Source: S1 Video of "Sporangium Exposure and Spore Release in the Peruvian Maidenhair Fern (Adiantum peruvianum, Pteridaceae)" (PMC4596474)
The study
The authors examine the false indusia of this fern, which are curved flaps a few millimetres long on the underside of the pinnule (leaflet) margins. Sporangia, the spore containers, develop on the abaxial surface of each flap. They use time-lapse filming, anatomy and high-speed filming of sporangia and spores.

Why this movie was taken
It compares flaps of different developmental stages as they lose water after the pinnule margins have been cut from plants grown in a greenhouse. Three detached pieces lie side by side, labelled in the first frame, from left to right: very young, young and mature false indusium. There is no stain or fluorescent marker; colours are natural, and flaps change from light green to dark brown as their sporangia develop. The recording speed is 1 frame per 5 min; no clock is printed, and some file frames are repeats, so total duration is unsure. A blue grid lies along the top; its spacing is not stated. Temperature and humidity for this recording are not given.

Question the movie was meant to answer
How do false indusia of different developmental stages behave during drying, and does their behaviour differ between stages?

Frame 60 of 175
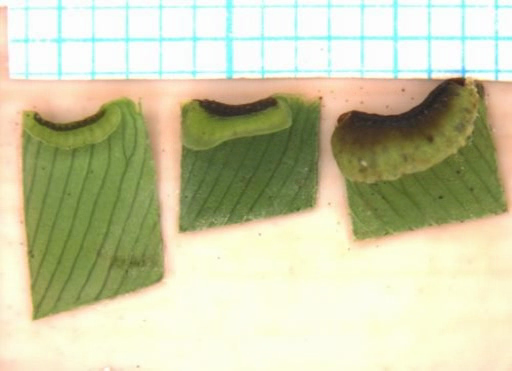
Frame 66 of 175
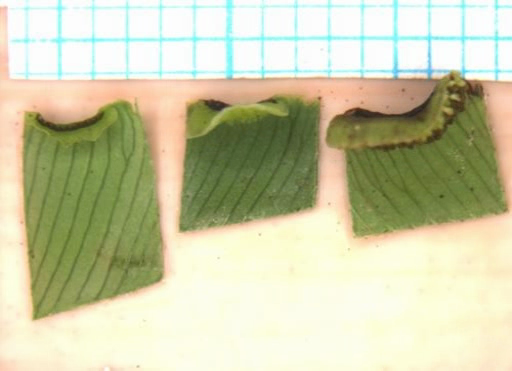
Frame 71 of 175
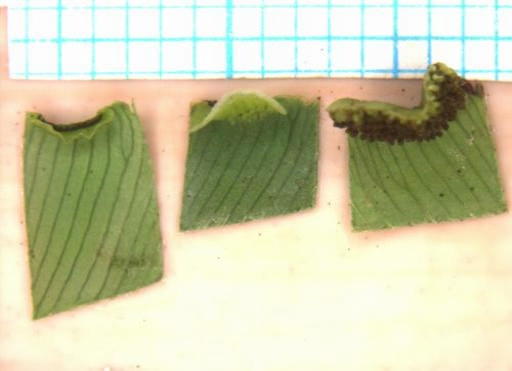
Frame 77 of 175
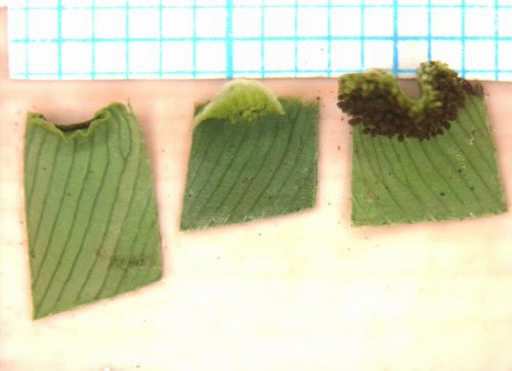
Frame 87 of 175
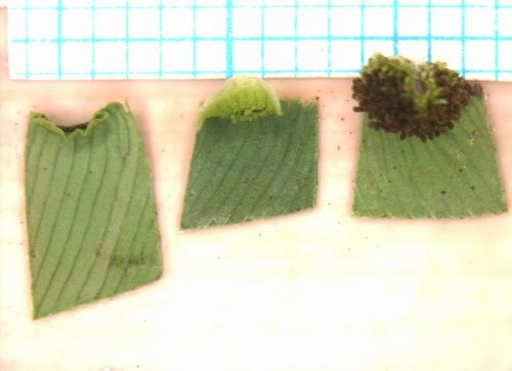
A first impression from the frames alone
The concave fold line may geometrically force lengthwise curl in the mature lid and pleating in the very young lid. The frames show all three lids attached along a notched, concave fold. As the mature lid tips over it, its two arms converge and the U-shaped gap shrinks to a small hole. In the very young lid, the ends turn up while the middle stays down in sharp pleats. Inference: a free edge that lay on the long outer side of the arc must fit on the short inner side after reflexion. The lid must then shorten its edge, pull its arms together, or buckle. This one constraint could explain two behaviours treated separately in the notes, and could make a short middle section the last part able to flip. Marginal shrinkage between veins is a competing cause and could act as well.

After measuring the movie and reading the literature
One hinge-free fern flap still curled lengthwise
As the spore-bearing flaps of this fern dry, mature flaps usually curl up along their length and the one youngest flap filmed pleats, but the single flap filmed after being cut free also rolled up at one end, so attachment to a curved hinge is not needed for some lengthwise curl, and its cause is still untested.

The spore-bearing flaps of Adiantum peruvianum are attached to the leaflet along an inward-curved line. The first reader proposed that this curved hinge forces two behaviours on drying: lengthwise curling of the mature flap and pleating of the very young one. The deciding tests, slit margins, narrow strips and straight hinges, are not in the films and could not be run.

Both behaviours are real. The mature flap passes from an open trough at frame 71 to arms nearly touching by frames 80-85, leaving a small hole, while the lamina narrows only 4-7%. In the one very young flap the margin becomes wavy by frames 62-64 and sharply pleated by frame 70; its ends turn up and its middle never does. These frames are distinct images, unlike the repeated opening stills.

Attachment to the hinge is not necessary for some lengthwise curl. In the S3 video the only flap filmed after being cut off still shortens, from 107 to 77 px by frame 43, and one of its two ends rolls inward. Its cut edge begins nearly straight and becomes notched. In S13 a shallow edge likewise deepens into a C.

Nor does one constraint cover the stages. The young flap flips its middle first, into a smooth dome. Flap width relative to fold radius has its lowest median of six attached flaps in the one that pleats, although the intervals of two others overlap it. The middle is clearly last in only one of six.

Some results favour a role for the fold. Convergence is seen in three of four attached mature flaps; the exception, S2 left, has the largest fold radius and peels end to end. The detached flap closes less completely, its notch depth is noisy and its silhouette lengthens again late. Geometry within the domed shell itself is not excluded.

The better account, about 65% likely and inferred, is that drying of the flap's bilayer inverts its curvature in both directions, with the fold perhaps modulating closure. Sections show tall outer cells collapsing over a thin inner layer. The pleats remain unresolved: tips about 22 px apart against stripes of about 10 px suggest vein control, but there are two pleats in one flap.

The authors report lateral regions flapping to the middle, show the semi-open young stages and the detached flap, and suggest veinlets and cell arrangement as causes. In the parts read they neither describe the pleats nor propose fold geometry. Graded-layer double curvature is known in sesame capsules, and curved-crease bending in folding design.

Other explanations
1. The attached concave fold forces lengthwise curl, as main cause in mature flaps: about 12%. For: 3 of 4 attached mature flaps converge, and the one that does not (S2 left) has the largest fold radius. Against: 1 of 1 detached flap still curls; the edge notch deepens with the curl; the young flap on a concave fold domes instead.

2. Fold or shell geometry as a modulator of bilayer curl: about 45%, not exclusive of the main explanation. For: S2 left, and the weaker, one-ended closing of the detached flap. Against: no straight-fold or slit control; age and environment differ among movies.

3. Very young pleats from a thin margin shrinking between stiffer veins: about 40%, against about 30% for fold-imposed edge compression; the rest unresolved. For: pale radial stripes 9.5-10.4 px apart (frame 47), pleat tips about 22 px apart (frame 70), roughly two stripes. Against: two pleats in one flap, irregular spacing (17.2 px) at the outermost radius, no proven match to veins.

4. Lamina narrowing pulls the arms together: about 10% as main cause. Lamina narrows 4-7% while the arms close fully, and S3 has no lamina.

5. Projection or frame artefact: under 3%. Touching arms and persistent pleats last over tens of distinct frames, and Fig 4A shows the mature motion from three views.

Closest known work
Nearest: PMC4596474 (source paper, opened): same lengthwise flapping, semi-opening and detached-flap curl. Left as new: only the undescribed pleats of one very young flap and the untested idea that fold shape modulates closing.

PMC5056167 (sesame capsule, passages opened): drying layers of graded thickness give non-uniform double-curvature bending; same principle of tissue layers setting two-directional curvature. Differs: a dry fruit without a fold, tested by cutting segments, which still bend.

PMC10976263 (curved-crease folding, passages opened): folding about a curved crease bends the attached surfaces. Differs: artificial sheets, no drying, no fern.

PMC4902084 (Venus flytrap, search abstract only): trap closure with snap buckling.

Ten searches found no other paper on the drying movement of fern false indusia; paywalled work was not searchable.

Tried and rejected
Automatic gap area between the mature arms: spills into background early and misses the visible final hole. Automatic left-tip position before frame 73: colour mask misses the pale arm. Young fold band after frame 66: the flap covers the fold. Lamina width for frames 120-175 and frame 45: disturbed by spores or meniscus. Radial stripes at the outermost radius (17.2 px): irregular. True free-edge length: not measurable in one projection. Fold radius of the detached flap: edge nearly straight, radius unconstrained [30-393 px]. S3 notch depth as a smooth trend: not monotonic, so only the visible notch is relied on. All 40 calls were used, so nothing further could be measured for this revision.

